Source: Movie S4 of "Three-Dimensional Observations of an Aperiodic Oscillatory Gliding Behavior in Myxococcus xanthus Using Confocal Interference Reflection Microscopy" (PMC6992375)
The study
The authors use label-free confocal interference reflection microscopy (IRM) to examine how live M. xanthus bacteria sit and move on a glass surface, comparing the wild type (DK1622) with motility mutants.

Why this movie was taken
It shows the double mutant ΔaglQ ΔpilA, which lacks AglQ (part of the AglRQS gliding motor complex) and PilA (a type IV pilus subunit). Cells in liquid medium were left in a glass-bottom dish for 20 min at 30°C before imaging. There is no fluorescent label: the signal is reflected laser light, and interference makes brightness depend on the distance between cell and glass. In the paper's M. xanthus IRM images, 488 nm reflection is cyan and 635 nm is magenta, and uneven background brightness is corrected; this movie appears to follow the same scheme. Single panel, 200 frames; the printed clock runs 00:00 to 10:46 (read as min:s), so about 3.2 s per frame. Scale bar 20 µm.

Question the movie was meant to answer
How do cells lacking both AglQ and PilA behave at the glass surface, and what interference pattern, if any, do they give over time?

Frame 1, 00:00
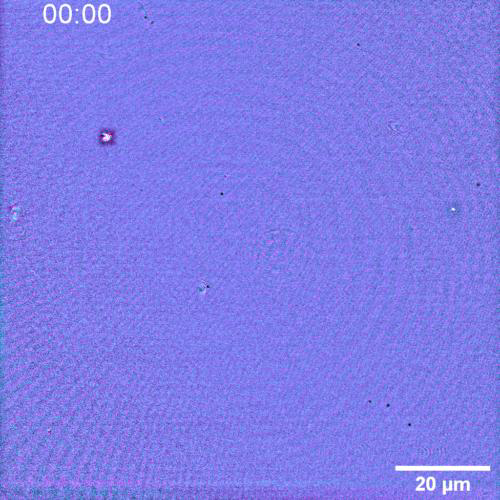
Myxococcus xanthus is a rod several micrometres long and about half a micrometre wide that crosses surfaces with two machines. In gliding, the proton-driven AglRQS motor powers Agl–Glt complexes that span the envelope and grip the substrate at focal adhesions. In twitching, polar type IV pili built from PilA extend, stick and retract. Pili also support exopolysaccharide production, so losing PilA probably costs adhesion as well as traction. Without AglQ and PilA, a cell should have neither engine; the test is whether its body can still settle against glass. Reflections from the glass and from the cell interfere, so a rod held close and flat should give a continuous signal along its length, and a tilted one should give bands.

After 20 minutes of settling, almost no cells are held against the glass. Across a field roughly 100 µm wide, I see no clear flat-lying rod, only a few compact reflecting spots and some faint ringed patches. The strongest spot, about 3 µm across, could be a cell touching by one pole, a small clump or debris; a single frame cannot decide. The ringed patches may be cells hovering above the surface. The mutants are probably mostly still in the medium, but movement over time must test that.

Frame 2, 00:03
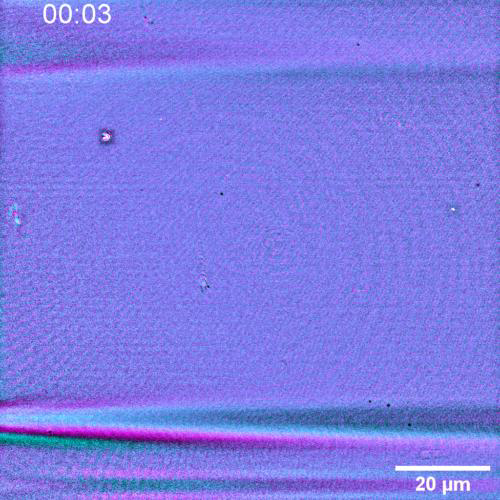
A few cells near the glass probably change tilt or height within three seconds, while nothing travels along the surface. Next to the left edge, a weak reflecting patch becomes a short broken row of spots about 4 to 5 µm long. Below the field's centre, a compact patch beside a fixed dark speck becomes a narrow streak with faint arcs stacked along it. Such broken signals suit a tilted rod whose gap from the glass varies along its length. Brownian motion or flow could swing a loosely held body this way without either motor, but two frames cannot show whether a pole is anchored.

The strongest spot stays put, so it is stuck, whether cell or debris. A faint ringed patch toward the upper right breaks into two weaker spots a few micrometres apart, so a cell there has probably changed tilt or height without leaving reflection range. The field-wide streaks are probably a focus or stage disturbance, which could also alter these weak patterns.

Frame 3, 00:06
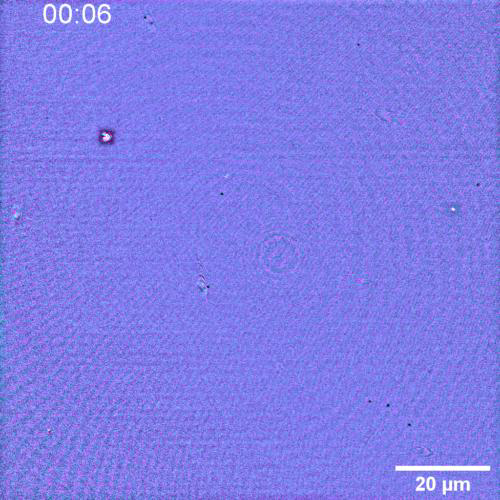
The cell beside the fixed dark speck, below the field's centre, is probably held near one end while the rest of its body tilts into the medium. Its reflection stays by the speck but now forms a tapering stack of arcs about 7 to 8 µm long, strongest near the speck and fading away from it. A rod rising from the glass would give such bands as its gap widens, and would fade as its far end leaves the focal section. Without AglQ or PilA, thermal motion or flow could be enough to swing it.

The cell by the left edge loses its broken row and keeps one compact spot near the row's lower end, consistent with steeper tilt, though the signal is weak. The upper-right patch is elongated again, about 2 µm from where it began, so that cell probably still hovers near the glass. The field-wide streaks have gone, confirming a passing disturbance. No cell shows directed travel or flat contact.

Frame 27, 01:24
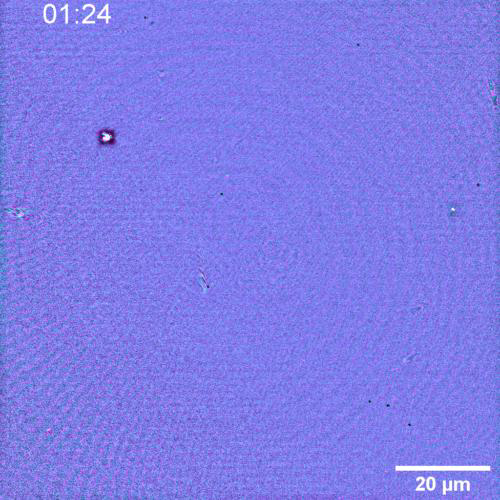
The cell at the left edge is probably tethered near one end and pivoting, with its body alternately tipping up and lying lower. Its reflection runs roughly up and down the field at 00:19, shrinks to a compact spot by 00:45, reappears as a banded diagonal about 6 µm long at 00:58, and lies nearly crosswise by 01:24. It has turned through roughly a right angle in about a minute without leaving its place. The irregular swing suits thermal motion or weak flow about a loose attachment, and needs neither AglQ-driven gliding nor pilus retraction.

The cell beside the dark speck keeps its place and approximate heading, though its bands shift, so its tilt or height probably still varies. A banded reflection has appeared at the upper right edge by 01:11 and persists, perhaps another cell reaching the glass. Other faint patches come and go, consistent with cells drifting through reflection range. No cell shows sustained flat contact or directed travel.

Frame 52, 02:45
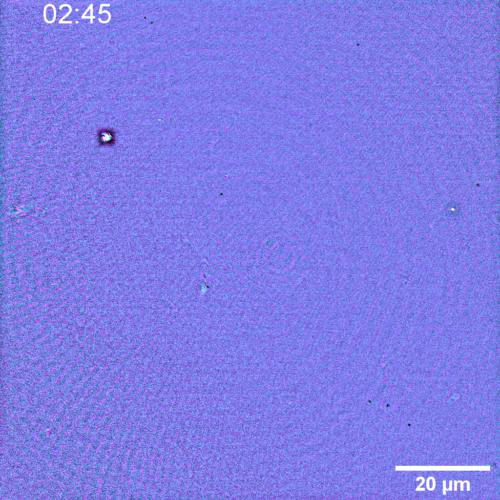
Two cells stay loosely attached and keep wobbling without moving along the glass, so the double mutant can hold a point of contact for minutes yet does not lay its body flat. The left-edge cell remains roughly crosswise but rocks: its banded reflection, about 6 µm long, slants one way at 01:37 and 02:19, levels between, and by 02:45 is weaker and slants slightly the other way. Such reversals suit thermal motion against a flexible tether better than a motor driving steady rotation.

The cell beside the dark speck changes at its held end. From about 01:37 the basal reflection turns from a hollow, banded patch into a solid spot, its peak contrast rising about 1.6-fold while fixed spots hardly change, and it stays so to 02:45. The gap at that end has therefore probably changed to a steadier, perhaps closer contact, since neither AglQ nor pili are available to pull it. The free part still rocks, its bands thinning to a faint trail by 02:45.

The upper-right-edge reflection fades by about 02:03, so that cell, if it was one, did not secure a lasting hold. The rings near mid-field share the wider ring pattern's centre and are probably optical.

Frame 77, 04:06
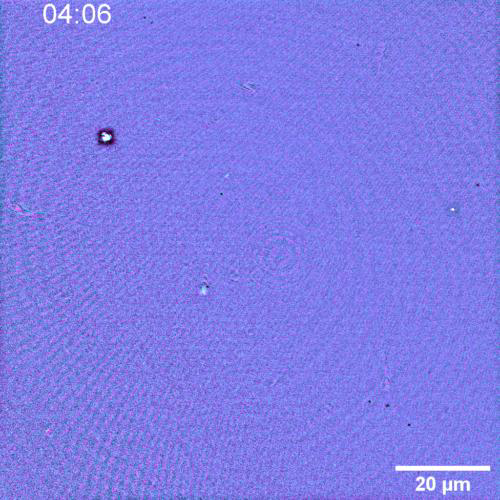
Both tethered cells keep their footholds while their free bodies tip toward and away from the glass, so four minutes of contact have not led to flat adhesion. In the cell beside the dark speck, the basal reflection stays put while a banded trail lengthens at 02:58, is nearly lost by 03:27, returns at 03:53 and shrinks again by 04:06. The higher tilt at 02:45 was therefore one swing rather than progressive detachment. Such irregular reversals fit thermal motion or weak flow about a compliant attachment.

The left-edge cell fades almost out of reflection range around 03:27, then reappears in the same place at 04:06 as a stronger spot with a thin tail, about 7 µm overall, so it probably tipped up without letting go.

A faint banded patch lies just below the speck's cell at 03:27, separated from its intact basal reflection, and is gone by 03:40; it is more likely a passing cell than the same body swung over. Another cell loiters near the upper middle, flickering in and out between 03:27 and 04:06 while wandering only a few micrometres. It is probably hovering or very weakly held.

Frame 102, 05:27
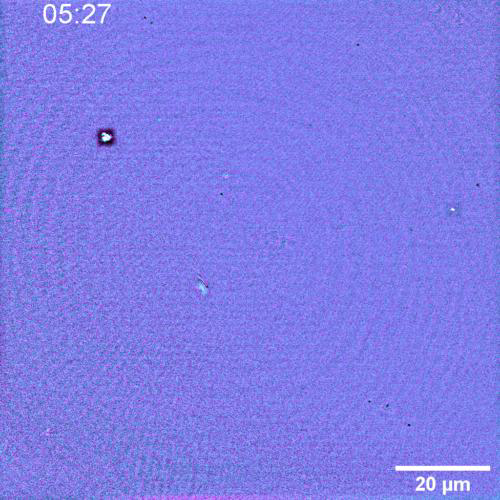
The cell beside the dark speck pivots about its foothold and briefly leans closer to the glass, but still does not settle flat. Its basal reflection stays by the speck while the banded trail keeps its old heading until 04:45, then turns roughly 30 to 40° by 05:01. At 05:14 the basal reflection stretches into a longer, more continuous streak, about 5 µm with its trail, as expected if a shallower tilt keeps more of the body near the surface. By 05:27 it has shortened again. This reversal, after more than five minutes of contact, again fits thermal motion or weak flow on a compliant attachment.

The left-edge cell still flickers in place until about 04:55, then dims to a faint trace; it may have tipped steeply or let go. The upper-middle cell fades near 04:32 but is back by 04:39. Beside it, a second cell hovers for about 50 seconds, from 04:22 to 05:11, sometimes giving an outline 8 to 9 µm long, so fairly level. It drifts several micrometres and then fades: lying near the glass is evidently not enough for it to adhere. A patch near the lower edge lasts only from 04:19 to 04:22.

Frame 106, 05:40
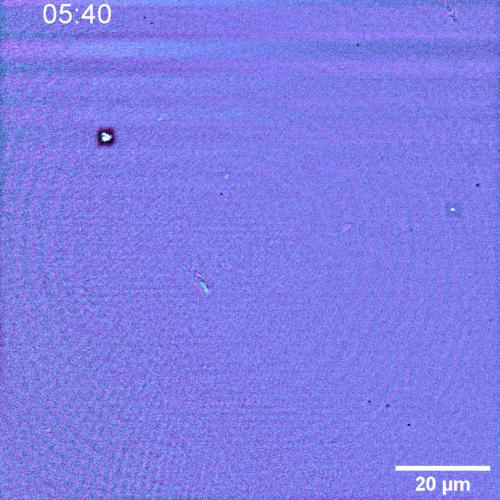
Cells of the double mutant reach the glass but mostly fail to stay, as expected if contact depends on chance approach and weak adhesion. Right of mid-field, a reflection flickers in one place from the start of this interval to 05:40 and is clearest at 05:31 as an outline about 5 µm long. Another appears near the lower edge only at 05:37. Both are probably cells dipping in and out of reflection range; neither moves far enough to suggest gliding, and free diffusion could keep a cell nearby for this long.

A banded reflection becomes clear at the top of the field, near the upper right corner, by 05:34 and persists to 05:40. It lies nearly 20 µm from the right-edge reflection lost by 02:03, so it is most simply a new arrival rather than that cell returning.

The cell beside the dark speck keeps its foothold and rocks. Its basal reflection alternates between compact and streak-like, ending as a narrow streak with a trail, about 6 µm overall, probably from a slightly lower tilt. The left-edge cell has not clearly returned.

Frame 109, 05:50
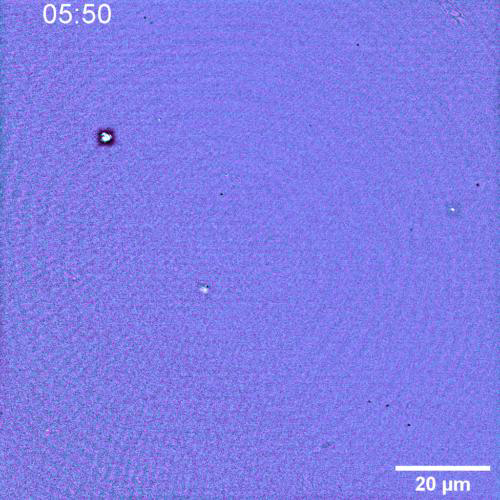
The cell beside the dark speck tips up steeply on its foothold within about ten seconds, without letting go or shifting along the glass. Its streak and trail, about 6 µm long at 05:40, shorten by 05:44 and shrink to a compact spot about 2 µm across by 05:47, still compact at 05:50. The spot stays beside the speck, so one end is probably still held while the rest of the body has risen out of reflection range. The lower tilt at 05:40 was therefore another passing swing, not a step toward flat adhesion. Thermal motion or weak flow on a soft attachment remains the simplest cause, with both motors disabled.

The newly arrived upper-right-edge cell keeps its banded reflection throughout, but the bands broaden and change slant, so it probably rocks too. About fifteen seconds in place does not yet prove a tether, since a free rod would also diffuse slowly. The faint patch near the lower edge returns where it was at 05:37, so one cell is probably lingering just above the glass there. The left-edge cell has not clearly returned.

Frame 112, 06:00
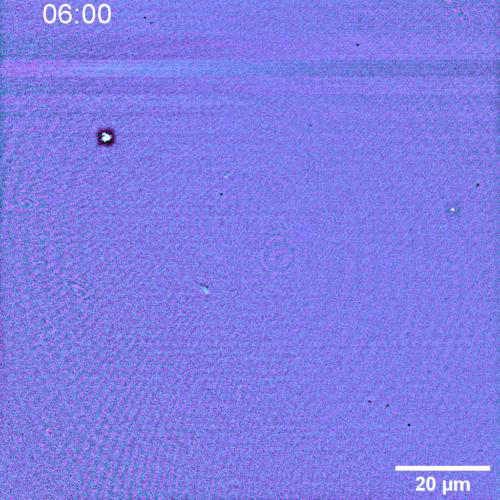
The cell beside the dark speck lowers its free body again without losing its foothold, so the steep tilt at 05:47–05:50 was another passing swing rather than a step toward release. Its reflection stays compact at 05:53, stretches into a narrow streak about 4 µm long by 05:57, and is slightly shorter at 06:00. Thermal motion or weak flow on a soft tether still explains this without either motor.

Other cells probably sample the glass briefly. The faint patch near the lower edge becomes an elongated outline about 6 µm long at 05:53, then is gone by 05:57, too quick for a firm hold. Another outline appears to the left of the speck's cell at 05:57 and remains nearby, shorter, at 06:00; two frames cannot show whether it is tethered. A faint banded patch near the left edge at 06:00 could be the earlier cell tipping down again or a new arrival. The upper-right-edge cell stays put while its bands weaken and change. No cell lies flat or travels.

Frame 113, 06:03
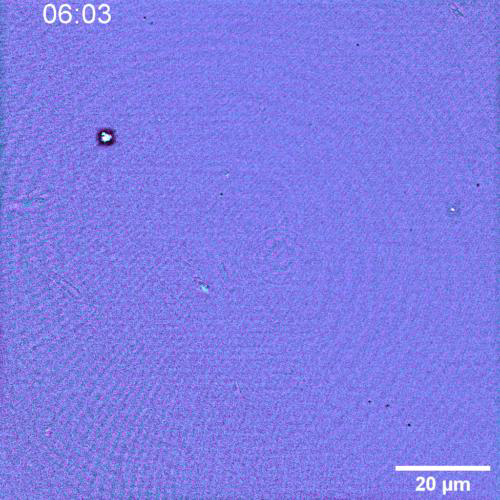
Several weakly held cells probably change tilt within three seconds, but none lies flat or travels along the glass. The cell beside the dark speck keeps its foothold: its basal reflection is still there, slightly broader, with faint lines extending beyond the speck, as expected if the body still slopes into the medium.

The outline to its left persists for a third frame and becomes parallel bands about 7 to 8 µm long. Bands that run along the body rather than across it suggest a fairly level cell hovering just above the glass; a tether is not yet shown. The left-edge patch also persists, now stretched roughly crosswise, near where the earlier cell rocked; this modestly favours that cell having stayed attached while tipped out of range, but a new arrival remains possible. The upper-right-edge cell regains clear bands within a few micrometres of where it appeared at 05:34, so it may be weakly held, although half a minute is short. A faint streak in the lower mid-field could be another drifting cell. Thermal motion or weak flow is enough to explain these changes.

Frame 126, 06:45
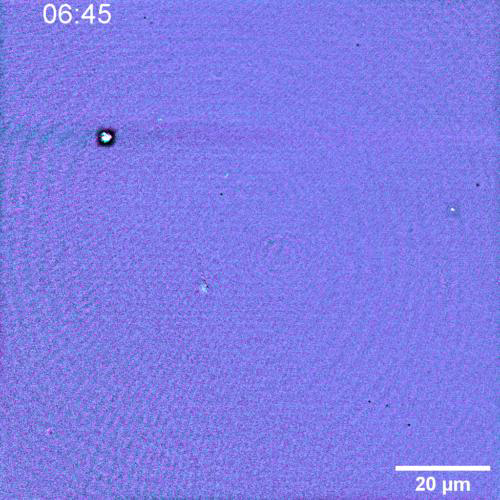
A third cell, to the left of the speck's cell, stays near the glass for about half a minute and then leaves, so even the longer visits of this mutant can fail to become firm adhesion. Its outline, 7 to 8 µm long, keeps nearly the same heading through 06:23 while shifting by 2 to 3 µm, fades by 06:32 and is gone by 06:39. Its bands still run along the body, as for a fairly level cell. A free rod would probably wander only a few micrometres in this time, so the cell may have been weakly held or simply hovering close to a surface it could not grip.

The cell beside the speck keeps its foothold. Its reflection stretches into a steeper-headed streak of about 5 µm at 06:39, then shortens by 06:45, another brief dip without flat attachment. The left-edge cell's patch shifts from crosswise to slanted, clearest at 06:26, then nearly fades, consistent with tethered rocking. The upper-right-edge cell comes and goes within a few micrometres and is not clear at 06:45. No cell travels directionally.

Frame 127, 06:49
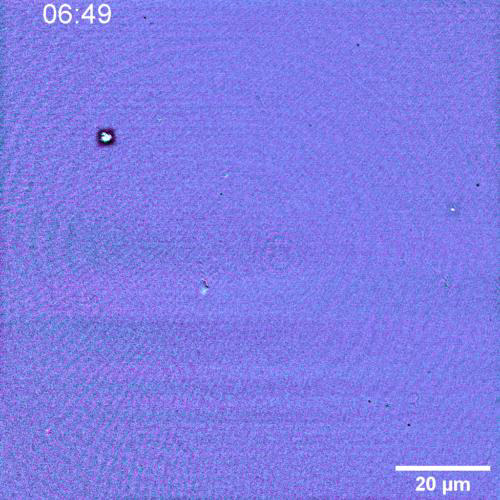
The cell beside the dark speck keeps its foothold and probably tips a little more steeply. Its basal reflection stays in place, while the faint bands running past the speck draw in, so the whole signal shortens from about 5 to 3 µm. The remaining bands next to the speck are sharper, as expected if only the part of the body nearest the attachment stays within reflection range. This small change lies within the cell's usual rocking and needs only thermal motion or weak flow, not AglQ or pili.

A small, faint patch appears near the right side, below the fixed bright spot there. It may be another cell dipping toward the glass, but one frame cannot show whether it holds. The left-edge and upper-right-edge cells give no clear signal, so their attachment is untested here; faint field-wide streaks, probably a brief focus disturbance, could hide weak patterns. No cell lies flat or travels.

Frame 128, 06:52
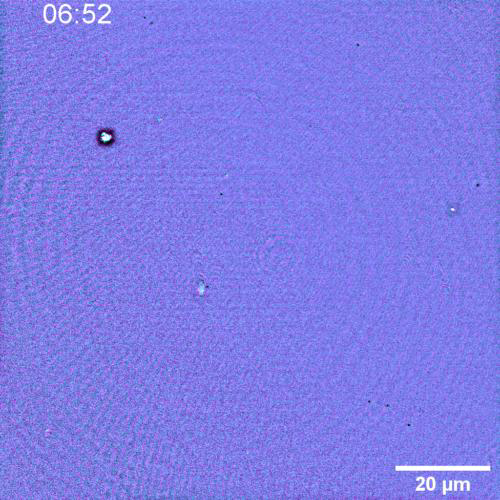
The cell beside the dark speck probably lowers part of its body toward the glass again, so the steeper tilt at 06:49 was another short swing about its foothold. Its compact reflection, about 2 µm long, becomes a narrow streak of about 3.5 µm, with faint arcs continuing beyond it. The streak suggests that more of the body is near the glass, and the arcs suggest that the rest still slopes away. The signal's centre shifts only about half a micrometre relative to the speck, within what pivoting or a tilt change could give, so this is not travel. Thermal motion or weak flow could do this in three seconds without AglQ or pili.

The faint patch near the right side dims to a few thin bands in the same place, so that cell, if it is one, has probably tipped or risen rather than left. The field-wide streaks have eased, yet the left-edge cell still gives no clear signal and the upper-right-edge cell at most a trace; they may be tipped out of range or detached.

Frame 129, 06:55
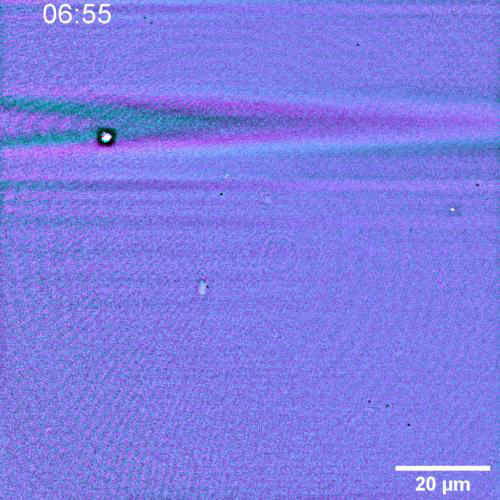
The cell beside the dark speck keeps its foothold and hardly changes its posture, so this interval adds three more seconds of one-ended contact without flat adhesion. Its basal reflection stays next to the speck as a short streak, slightly broader and duller, with faint arcs still curving around the end that slopes into the medium. That is within its usual rocking, and neither AglQ nor pili are needed to explain it.

The broad bands across the upper part of the field are a passing focus or stage disturbance, not cells reaching the glass. They have mostly died away at the level of the speck's cell, but they could hide weak patterns higher up, so the upper-right-edge cell cannot be judged here. The left-edge cell gives no clear signal.

A faint, small outline appears just right of mid-field. It may be another cell dipping toward the surface, but one frame cannot show a hold. No cell lies flat or travels.

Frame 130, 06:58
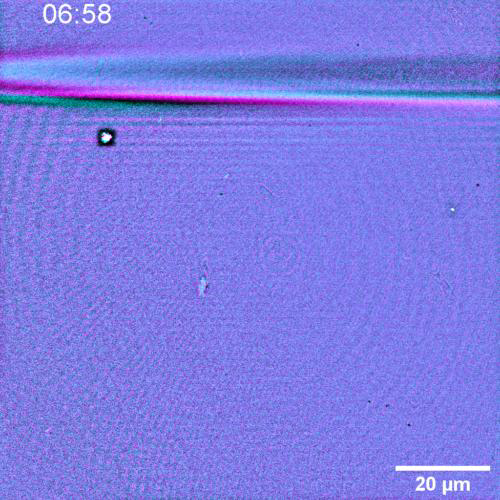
The cell beside the dark speck keeps its foothold and still does not settle flat. Its reflection stays at the same place and heading, lengthening slightly to about 4 µm with bands across it, so its body probably dips a little while still sloping into the medium. That lies within its usual thermal rocking.

Near mid-field, the faint outline seen at 06:55 is now a thin slanted line about 3 µm long, consistent with a cell turning or changing tilt near the glass. Two frames cannot show a tether. Toward the right side, a similar faint line lies where a patch showed at 06:49, so the same cell probably lingers there, dipping in and out of reflection range. A small reflection above the mid-field persists and becomes slightly elongated; it could be one pole touching, or debris.

A second, sharper passing disturbance across the upper field could hide weak patterns there. At the upper right edge a faint stack of bands shows just above it, so that cell has probably tipped low again; the left-edge cell gives no clear signal. No cell travels directionally.

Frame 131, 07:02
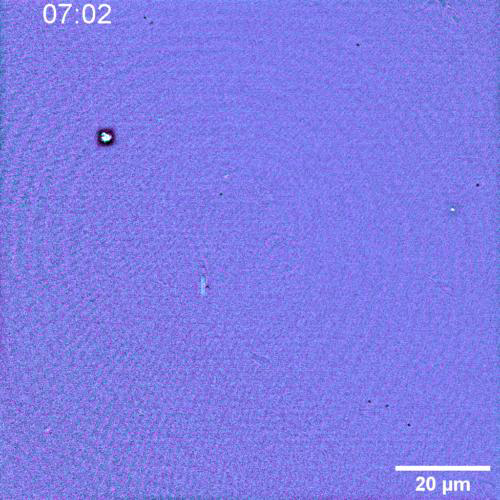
The cell beside the dark speck keeps its foothold and probably dips a little lower. Its reflection becomes a straighter, more even streak about 4 µm long, with only faint arcs beyond one end, as expected if the held part lies more level while the rest slopes into the medium. Earlier dips like this reversed within seconds, so it is not yet flat adhesion, and thermal motion or weak flow is enough without AglQ or pili.

With the passing disturbance gone, the upper-right-edge cell gives a clearer slanted, banded reflection close to where it was first seen at 05:34. This favours one weakly held cell tipping in and out of range, though a replacement cannot be excluded. The left-edge cell gives no clear signal even without the disturbance, so it is steeply tipped or gone.

The slanted line near mid-field has nearly faded, consistent with a brief visit, while the right-side line is weaker but still in place, some twelve seconds after 06:49. A faint streak in the lower mid-field may be another drifting cell. No cell travels directionally.

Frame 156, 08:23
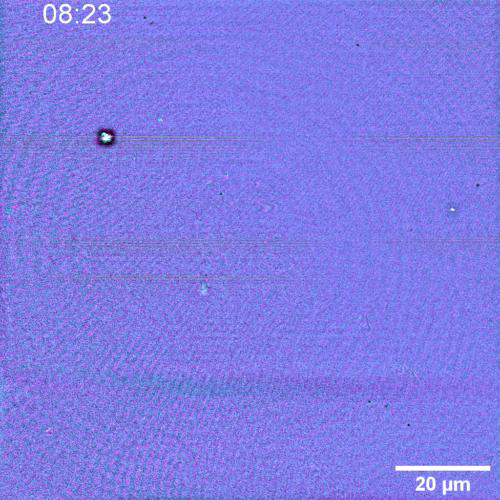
The cell beside the dark speck probably spends most of this interval tipped up on its foothold, so the dip at 07:02 was again not a step toward flat adhesion. Its 4 µm streak has shortened to a compact reflection of about 2 µm by 07:15 and is mostly compact through 08:23, with brief stretches to about 3 µm near 07:34 and 08:00 and faint arcs coming and going past the speck. The base does not move, so one end has now stayed at the surface for over eight minutes. Weak, one-ended contact remains the simplest reading: the tether limits drift but not tilt.

The left-edge cell gives nothing clearly above background, only doubtful traces near 07:12 and 08:23, so it has probably let go or stands too steeply to be seen. The upper-right-edge reflection is strong at 07:15, then slides to the border of the field and flickers there until about 07:50, so its hold, if any, is loose. A faint line toward the upper right at 07:41 is probably a brief visitor, and another cell flickers at the lower right from about 08:10. No cell travels directionally.

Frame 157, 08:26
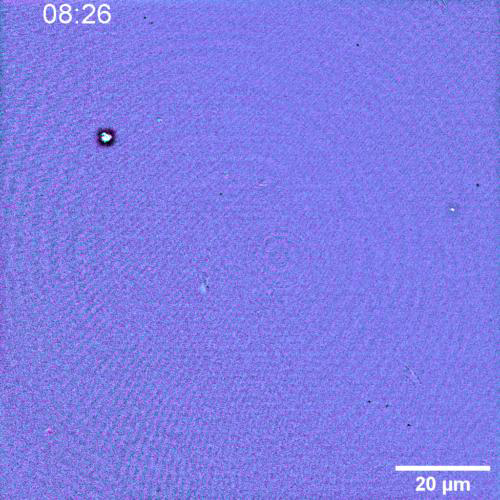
The cell beside the dark speck stays tipped up on its foothold. Its compact reflection, about 2 µm long, keeps its place, now with only a faint trace running past the speck, so most of the body probably still slopes out of reflection range. This adds a few seconds of one-ended hold, with no move toward flat contact.

Around it, weakly held or free cells probably keep sampling the glass. Toward the lower right, a faint patch at 08:23 becomes a clearer slanted outline about 4 to 5 µm long. This suits a cell hovering or tilting near the surface, but two frames cannot show a tether, and the passing disturbance at 08:23 may have blurred the first view. A faint banded reflection returns at the upper right edge, modestly favouring a cell still tethered there over one that has left. The left-edge patch is no longer clear. None of these changes requires gliding or pilus retraction, and no cell travels directionally.

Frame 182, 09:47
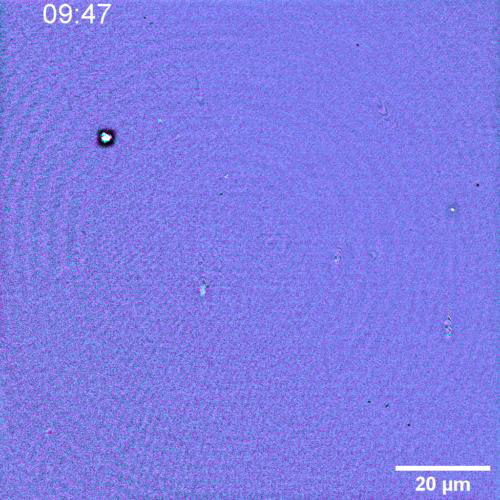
A new cell probably gains a one-ended hold toward the right side, below the fixed bright spot, so the mutant can still form fresh weak contacts late in the recording. It is absent at 08:42, present at 08:45, and its reflection stays centred within about 1 µm through 09:47, changing from a stack of bands to a slanted mark and back to a stack about 5 to 6 µm long. A minute in place with changing bands suits a tethered rod that swings and tilts, powered by thermal motion or flow.

Other cells gather in the right half. A banded reflection toward the upper right stays within a few micrometres from 09:05 to 09:47, and a patch right of mid-field keeps its place from 09:21; both are probably weak tethers. Another, above the upper-right one, shows from about 09:08 to 09:37, and cells flicker near the upper middle.

The speck's cell keeps its foothold past nine minutes. Its reflection is compact until 08:52, stretches at 09:05, shortens by 09:21 and stretches again by 09:34, so it is still rocking rather than settling flat. The lower-right outline is gone by 08:39. No cell travels directionally.

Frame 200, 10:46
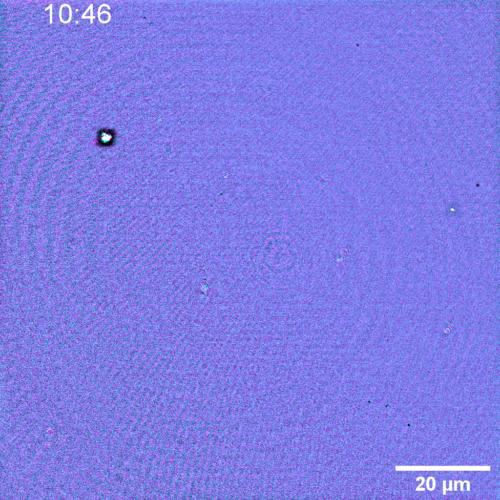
The double mutant ends the recording as it began: a few cells held by one end and rocking, none lying flat or travelling. The cell beside the dark speck keeps its foothold past ten minutes. Its free body swings sideways as a slanted trail at 10:07–10:16, swings back as a banded streak of about 6 µm at 10:26, then tips up to a compact spot of about 2 µm by 10:36.

The newer cell toward the right side gives a longer streak at 09:57, then shrinks and changes heading but stays in place to 10:46, strengthening the case for a tether now two minutes old. The patch right of mid-field fades from about 09:50 to 10:13 and returns at the same spot, so it too is probably tethered. The upper-right banded cell lasts until about 10:00, nearly a minute in all, then is lost apart from a faint trace near 10:30. Above it, an outline at 10:07 reappears where a cell showed before 09:37. An outline near the upper middle at 09:57 is a passing cell.

Thermal motion or weak flow explains all this. Losing both AglQ and PilA therefore leaves weak, point-like contact with shifting bands. In the companion movies, cells lacking only AglQ lie flat in numbers, while cells lacking only PilA leave the glass as empty as here, which points to pilus loss.

